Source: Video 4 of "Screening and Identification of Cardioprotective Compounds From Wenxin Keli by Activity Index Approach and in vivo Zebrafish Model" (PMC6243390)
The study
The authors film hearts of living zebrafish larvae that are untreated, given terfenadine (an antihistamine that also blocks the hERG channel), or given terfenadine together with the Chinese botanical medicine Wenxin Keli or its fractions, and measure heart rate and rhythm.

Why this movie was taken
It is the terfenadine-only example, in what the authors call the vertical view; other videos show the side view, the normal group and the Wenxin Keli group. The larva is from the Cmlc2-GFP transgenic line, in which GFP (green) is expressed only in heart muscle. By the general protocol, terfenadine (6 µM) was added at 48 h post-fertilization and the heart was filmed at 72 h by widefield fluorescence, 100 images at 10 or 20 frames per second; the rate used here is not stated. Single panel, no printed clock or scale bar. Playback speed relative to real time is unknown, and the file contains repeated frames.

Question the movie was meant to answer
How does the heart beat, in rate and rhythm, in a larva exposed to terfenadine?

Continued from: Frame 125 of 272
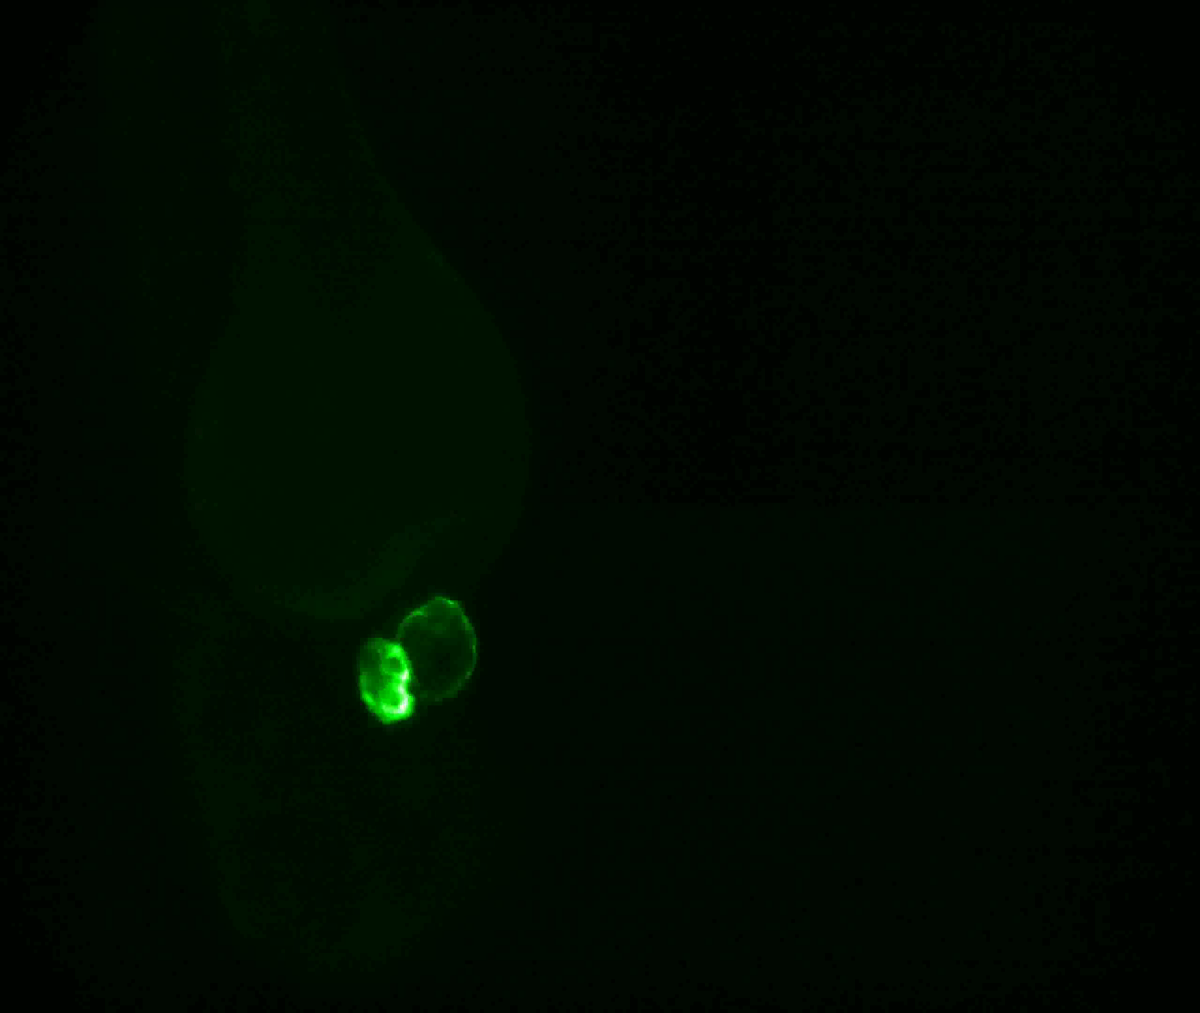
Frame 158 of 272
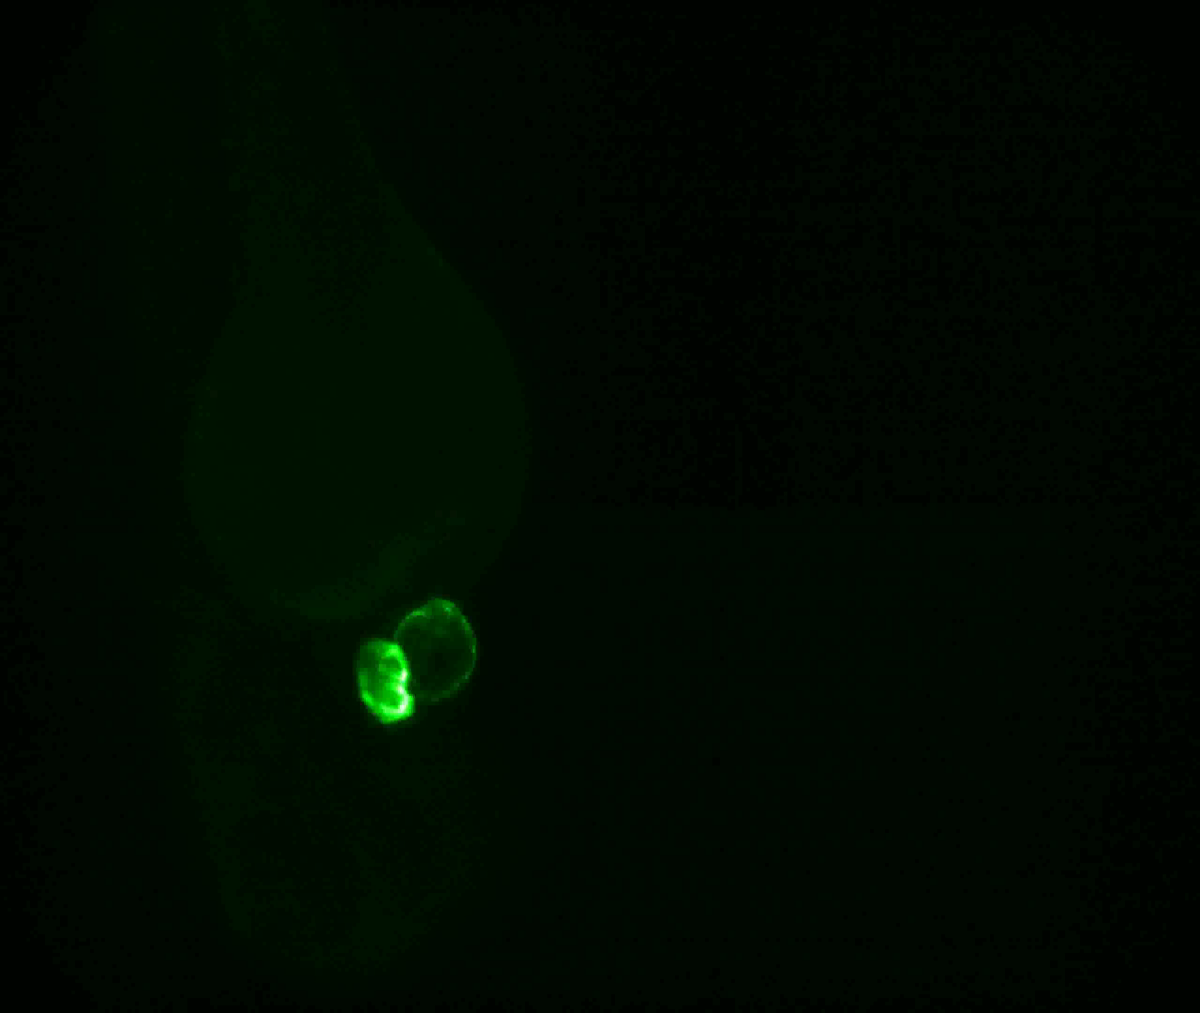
The ventricle's weak contraction relaxes, and the next atrial beat fails to renew it. Muscle signal in the lower chamber is still raised when the atrium contracts again, about 25 frames after its last beat; it then drops back to rest over about 10 frames. With that atrial beat the inner ring fades and the ventricular wall is drawn outward only briefly, in time with the atrium, so this movement is passive. The earlier change is better read as a held contraction that has now ended, because it outlasted the atrial movement and faded on its own schedule.

The impulse therefore reached a ventricle that had not fully relaxed and drew no response, which fits muscle still refractory after a long activation. Block in the atrioventricular canal remains possible, and the film cannot tell which. hERG block would favour refractoriness because this potassium current ends the ventricular action potential.

The atrium is little affected: the yolk-side end narrows while the opposite end bulges, the chamber refills to its former size, and the same end is now thickening again as the next beat starts, one usual interval later. Steady timing and unchanged filling argue against a failing atrial pacemaker or progressive atrial dilation.

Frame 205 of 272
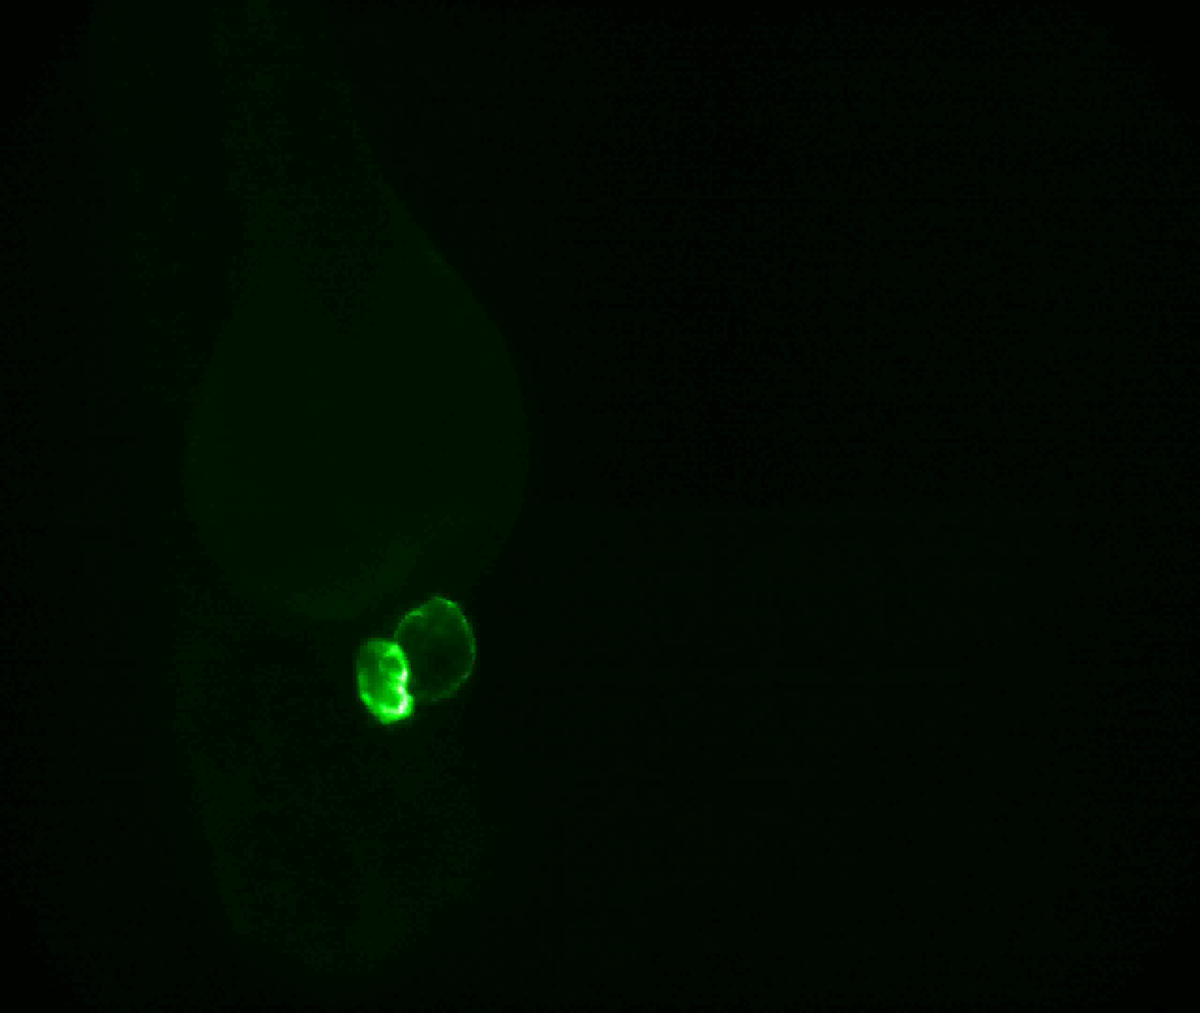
The ventricle settles into answering every second atrial beat. The atrial contraction that was starting at the last note is followed, about 10 frames later, by muscle signal filling the lower ventricle, with a peak about 14 frames after atrial contraction and a narrowing of the lower chamber by roughly 2%. The atrium has already refilled by then, so the change is probably the ventricle's own weak contraction. The next atrial beat, about 27 frames after the first, again finds the ventricle not fully relaxed. It draws the facing wall outward briefly and the ring blurs and sharpens with it, but the lower chamber only clears to rest.

Two successive responses have now come two atrial beats apart, each followed by a missed beat, so 2:1 block fits better than lasting standstill. In zebrafish with a mutant ERG channel, the ventricle likewise contracts after every second atrial beat because its repolarisation is prolonged (PMC3925185). That mechanism is plausible under terfenadine but is not shown by GFP. The small squeeze points also to poor contractility or poor filling.

The atrium itself keeps its spacing and its full resting size, so its pacemaker and muscle show no fatigue.

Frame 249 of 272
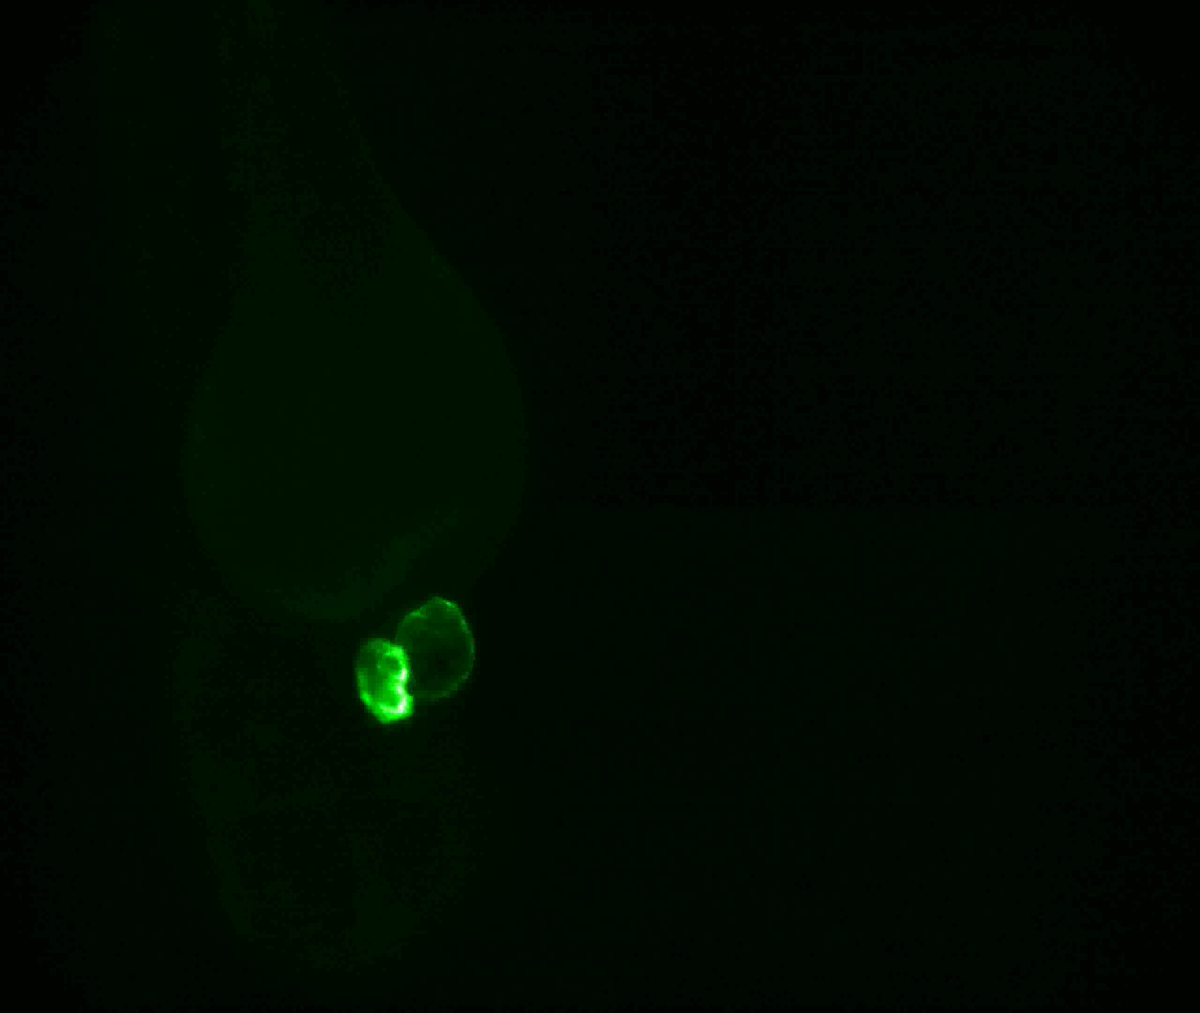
The atrium quickens, and its early beat catches the ventricle still contracted. One atrial beat comes at the usual 27–28-frame spacing, and the ventricle answers it: after 8 frames or more, muscle signal fills its lower chamber, rounding out the contour there, and the lower half narrows by about 2–3%, most strongly around 14 frames after the atrial contraction. Again this happens with the atrium full and quiet, so it is more likely ventricular shortening than atrial pull, though a focus shift cannot be ruled out.

The following atrial beat starts only about 16–19 frames later, while that filled-in state is at its peak. The atrial muscle shortens abruptly, most at the yolk-side end, and refills to its earlier size, but the ventricle merely relaxes from then on, its lower contour softening and its ring staying clear. An impulse arriving so early would meet depolarised, refractory muscle, which explains the missed beat without complete block. This is the third response in a row at two-beat spacing.

The short interval breaks the steady atrial rhythm. The pacemaker may have sped up, a second atrial focus may have fired, or the late ventricular activation may have travelled back into the atrium; wall motion alone cannot choose between them.

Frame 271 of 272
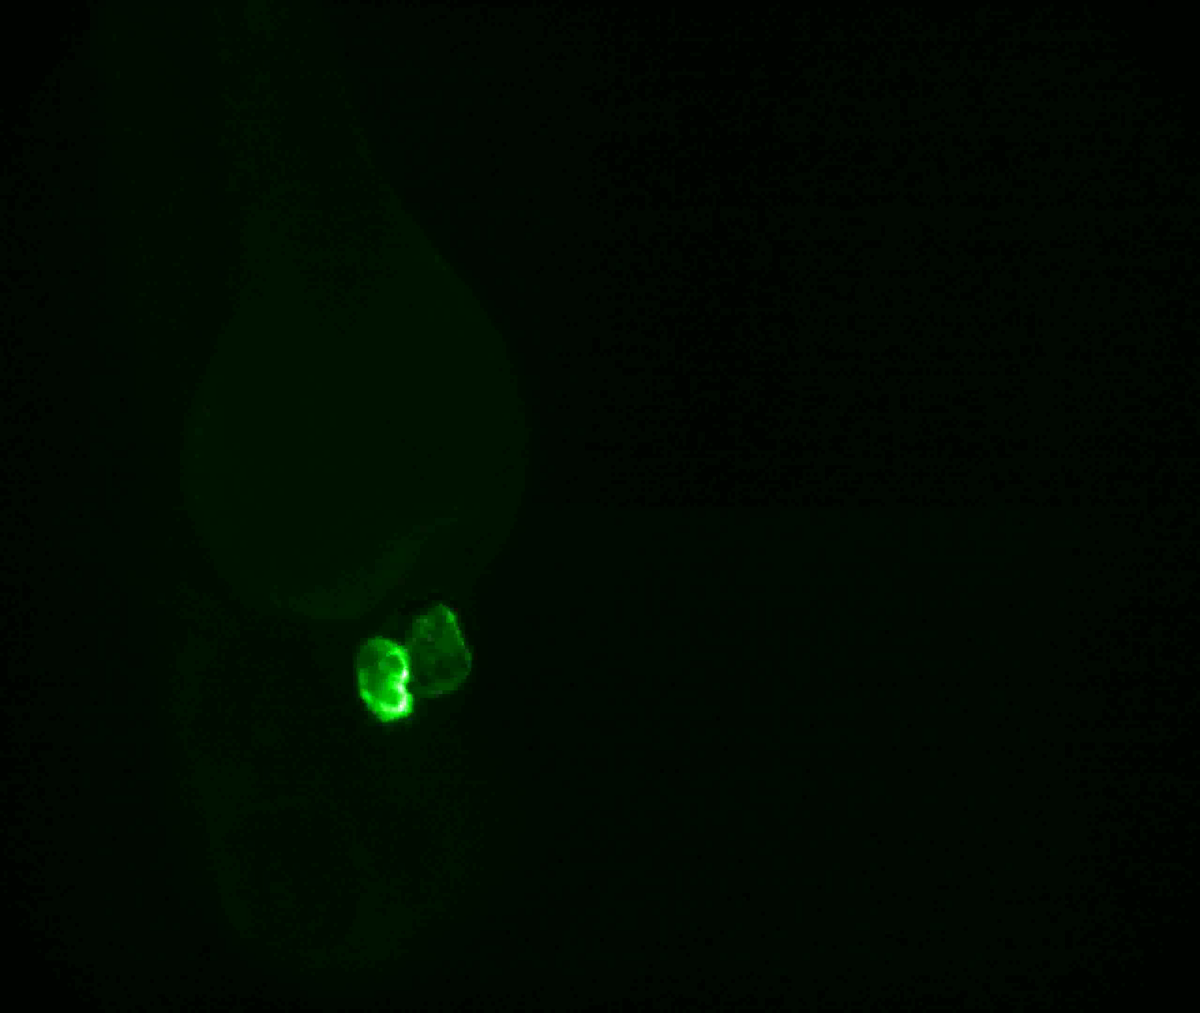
The atrium keeps its faster pace, and the ventricle does not answer the first of its two beats. The atrial muscle shortens abruptly, refills fast and then more slowly to nearly its earlier full size, rests briefly, and is now contracted again, its yolk-side wall drawn in and GFP denser as the muscle bunches. The two contractions start about 17–20 frames apart, close to the short interval before them, so the speeding up is sustained over several beats and is not a single early one.

With the first beat the ventricle is only drawn slightly outward. Its lower chamber is still a little brighter than at rest when that beat arrives, and then clears within about 6 frames and stays clear until the atrium contracts again, with no delayed filling-in. The ventricle's response to the final beat would fall outside the movie.

After three responses two atrial beats apart, the ventricle has now missed two beats running. A recovering ventricle given less time between impulses would be expected to drop more of them, so a shift from 2:1 toward 3:1 or higher block fits prolonged refractoriness, plausibly through terfenadine's hERG block. Failure in the atrioventricular canal at the faster rate would look alike. Voltage or calcium recording would separate these from weak contractility.

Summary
A pacemaker, probably near the venous inlet, drives the atrium, which should pass each impulse through the atrioventricular canal to the ventricle. The atrium starts twelve beats: near frames 2, 29, 51, 78, 107, 133, 160, 187, 215, 232, 250 and 268, each timed to within about 3 frames. Each is a quick shortening, led by the yolk-side end, then refilling to nearly the same full size, so atrial muscle does not visibly fail. Intervals are mostly 22–29 frames, then shorten to about 16–20 from the ninth beat.

Every atrial beat draws the adjoining ventricular wall outward a little, but only four, beats 2, 5, 7 and 9, are followed by a delayed response. Muscle signal fills the lower ventricle from about 8–10 frames after the atrial contraction, peaks near 14, and is still partly held when the next atrial beat arrives. The ventricular outline narrows by no more than about 3% in its lower half. This is probably a slow, weak contraction that begins when the atrium is already refilled. Beats arriving before it has relaxed never draw another, which fits a ventricle still refractory, plausibly from prolonged repolarisation under hERG block.

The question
The heart shows second-degree-type block with a variable ratio: one 3:1 gap, two 2:1 gaps, then two missed beats when the atrium speeds up; the response to beat 12 is not filmed. In the authors' untreated larva in the same view, the chambers alternate one to one and the ventricular outline changes by about 25% each beat. Their terfenadine side view shows a ventricular response after every third atrial beat.

The untreated film has about 28 beats in the same number of frames. If both hold 100 images taken at 10 per second, the control beats about 167 times a minute, the terfenadine atrium about 70 overall (60 before it quickens), and its ventricle about 30–40 less often paced, at 27–54-frame multiples. At 20 per second the control would reach an unlikely 335. Atrial slowing is therefore likely if the frame rates match. Another group counted 175 per minute in controls and 80 with terfenadine (PMC8591872), and 2:1 block is reported with terfenadine (PMC3620317). One larva per group, and GFP that reports muscle and not voltage, leave the mechanism inferred.

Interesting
1. The ventricle's responses are late and long, filling most of an atrial interval. Delayed repolarisation, slow conduction through the canal or slow relaxation could cause this, and a focus shift could mimic part of it. High confidence in the pattern, low in its cause. Simultaneous voltage and calcium imaging of both chambers, with terfenadine washout, would separate these.

2. The atrium accelerates after frame 215, and the next two beats draw no delayed ventricular response. Impulses may arrive before the ventricle recovers; the pacemaker may have sped up, or another atrial focus taken over. High confidence in the shorter intervals, low in the mechanism. Longer recordings, atrial activation maps and pacing at set rates would test it.

3. A ventricular response may hasten the next atrial beat. Here the evidence is weak: intervals containing one (about 22, 26, 27 and 17 frames) overlap the others before the acceleration (27–29). In the terfenadine side view it is clear: each of four ventricular responses is followed by the shortest interval, about 11–14 frames against 19–30 otherwise. Mechanical or reflex feedback on the pacemaker, as described in human heart block, or an impulse returning from ventricle to atrium could do this. Confidence is moderate in the side view and low here. Faster filming, with contraction blocked or autonomic input removed, would test it.

